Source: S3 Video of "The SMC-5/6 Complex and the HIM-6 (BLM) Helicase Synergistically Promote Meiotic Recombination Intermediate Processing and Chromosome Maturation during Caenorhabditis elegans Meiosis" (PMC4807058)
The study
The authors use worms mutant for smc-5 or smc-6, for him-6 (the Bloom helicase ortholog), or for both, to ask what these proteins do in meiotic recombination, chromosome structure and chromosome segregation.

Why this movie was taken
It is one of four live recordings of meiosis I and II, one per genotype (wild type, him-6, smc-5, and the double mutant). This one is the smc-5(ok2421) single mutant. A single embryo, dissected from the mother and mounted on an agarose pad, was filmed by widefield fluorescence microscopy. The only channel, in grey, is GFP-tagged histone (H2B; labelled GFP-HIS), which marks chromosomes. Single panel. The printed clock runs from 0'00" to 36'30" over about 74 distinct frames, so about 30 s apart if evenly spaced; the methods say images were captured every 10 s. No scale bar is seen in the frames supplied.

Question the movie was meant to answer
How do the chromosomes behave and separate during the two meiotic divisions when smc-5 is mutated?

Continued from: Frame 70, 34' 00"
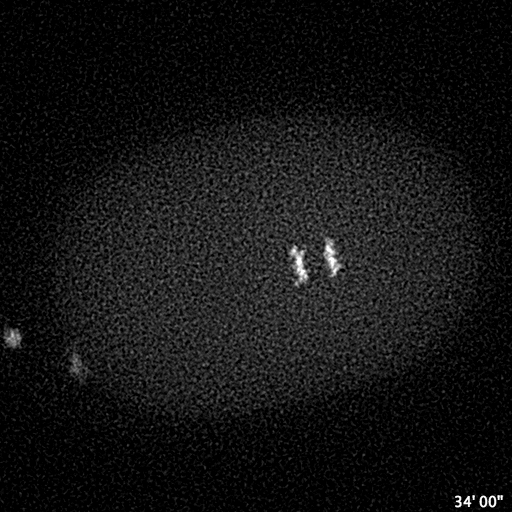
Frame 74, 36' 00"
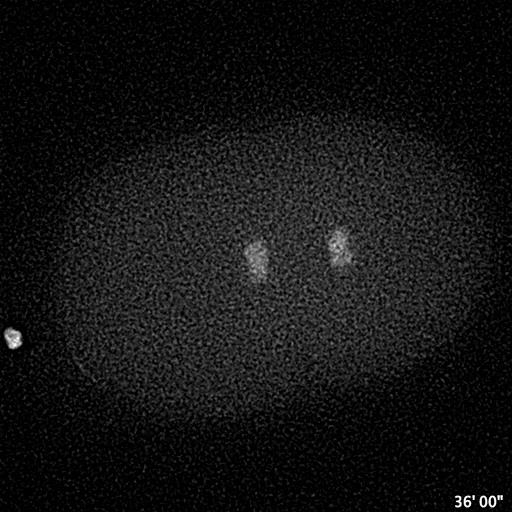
The egg has carried its first mitosis through anaphase and is entering telophase. The distance between the sister sets grows about 2.6-fold by 36' 00", fastest in the first 30 seconds and then slowing. In wild type, dynein at the cortex pulls the spindle poles apart at this stage, and probably does so here. The axis between the sets is nearly level at 34' 30", tilts by about 20 degrees at 35' 00", then partly straightens, with the posterior set swinging more. This fits spindle rocking from stronger posterior pulling, though 30-second sampling could miss whole swings. After 34' 30" the anterior set makes most of the net separation, so the earlier posterior movement does not continue, but the division remains off-centre.

Both sets widen and dim from 35' 30", probably as their chromatin decondenses and nuclei rebuild. Focus may add to the dimming, since the first polar body sharpens. No bridge or lagging chromosome appears, and no clear cleavage furrow yet, so losing SMC-5 leaves bulk separation intact here; finer DNA links could be missed.

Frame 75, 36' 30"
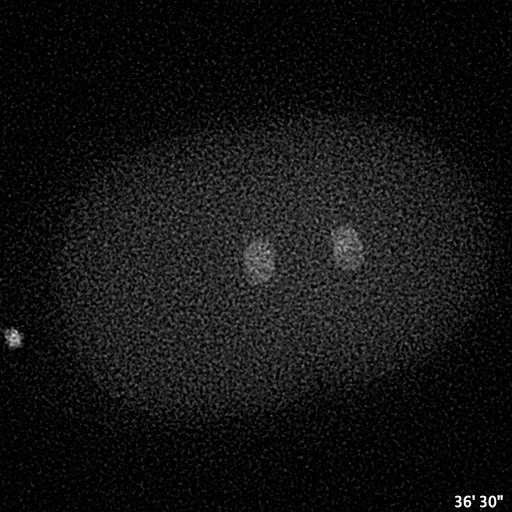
The egg is rebuilding two daughter nuclei, so its first mitosis has reached telophase. Within 30 seconds both sister sets change from narrow bars to even, hazy ovals, widening by roughly a third mainly along the spindle axis while their length changes little. Falling CDK activity probably lets the chromatin decondense and envelopes re-form, with nuclear import starting the swelling. The first polar body also dims, so focus may exaggerate the fading, but blur alone would not favour one direction so strongly.

The distance between the nuclei grows by only about 7 percent, nearly all from the posterior one, so spindle elongation is almost finished. The unlabelled cytoplasm still shows no clear cleavage furrow.

No bridge, lagging chromosome or micronucleus is visible. In this egg, losing SMC-5 therefore left bulk separation intact in both meiotic divisions and first mitosis, but fine DNA links, breaks or wrong chromosome numbers would escape this histone marker.

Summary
This egg must halve its maternal genome twice, discard the surplus into polar bodies, and then unite the remaining set with the sperm's. GFP-H2B shows chromatin only; spindles, envelopes and motors are inferred. The loose meiotic chromosomes stay separate until 2' 00", close into a ring at the cortex by 2' 30", and part as two sets by 3' 30"–4' 30", probably when separase cuts cohesin between homologs. The retained set lines up by 11' 00", forms a ring at 14' 30", and sister chromatids are apart by 15' 00". By 20' 30" the maternal set decondenses, and by 22' 30" two pronuclei are clear while the egg's outline begins to indent. Histone import probably brightens both. They approach from about 25' 00", the maternal one running fastest, and meet at 28' 30"; dynein probably carries it. The pseudocleavage waist flattens by 29' 00"–29' 30". The pair centres and probably rotates while chromosomes condense. Envelopes probably break down by 31' 30". A metaphase plate is present at 33' 00", sister sets have separated by 34' 00", and daughter nuclei are re-forming at 36' 30".

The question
The movie answers partly. In this smc-5 egg, both meiotic divisions achieve bulk separation: homologs at 3' 30"–7' 00" and sisters at 15' 00"–19' 30". Each produces two compact sets with no visible lasting chromatin bridge or stranded fragment. In the companion smc-5; him-6 recording, thick chromatin strands join the separating sets for minutes, so a bridge of that size should have been visible here. The egg also forms a maternal pronucleus (20' 30"–22' 30") and completes chromosome separation in its first mitosis (34' 00"–36' 30"). SMC-5 therefore was not needed for gross separation here. This fits earlier work in which smc-5 and smc-6 mutants carried chromosome fragments yet kept normal chiasmata and 98–99 percent embryonic viability (PMC2908675). One embryo per genotype cannot show how often defects occur, and overlap prevents a firm chromosome count. Thin DNA threads, brief bridges, breaks or wrong chromosome numbers could be missed.

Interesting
1. The presumed second polar body lies close to the first at 28' 30", then moves inward from 29' 00" to 30' 30" as the egg's anterior surface recedes, while the first stays put. In wild type, the first is fixed in the outer eggshell and the second is mobile in the layer around the embryo (PMC5603424), so the retracting surface may carry it. Fairly sure of the movement; its identity across focus changes is less certain. Test with membrane and eggshell markers in z-stacks.

2. Maternal chromatin becomes patchy at 27' 30"–28' 00", when sperm chromatin is more even, but the difference is gone by 28' 30". In the companion him-6 embryo both pronuclei turn patchy at about the same time. The genomes might begin condensing at slightly different times, normally or because of damage. Low confidence, because focus differs. Test with volumetric imaging of both genotypes and a replication marker such as PCNA.

3. One compact body lies off the forming mitotic plate at 32' 00". It could be a normal late-aligning chromosome, or one with faulty attachment or damage. Low confidence, since it may simply leave focus by 32' 30". Test with kinetochore and tubulin markers across many smc-5 and wild-type embryos.

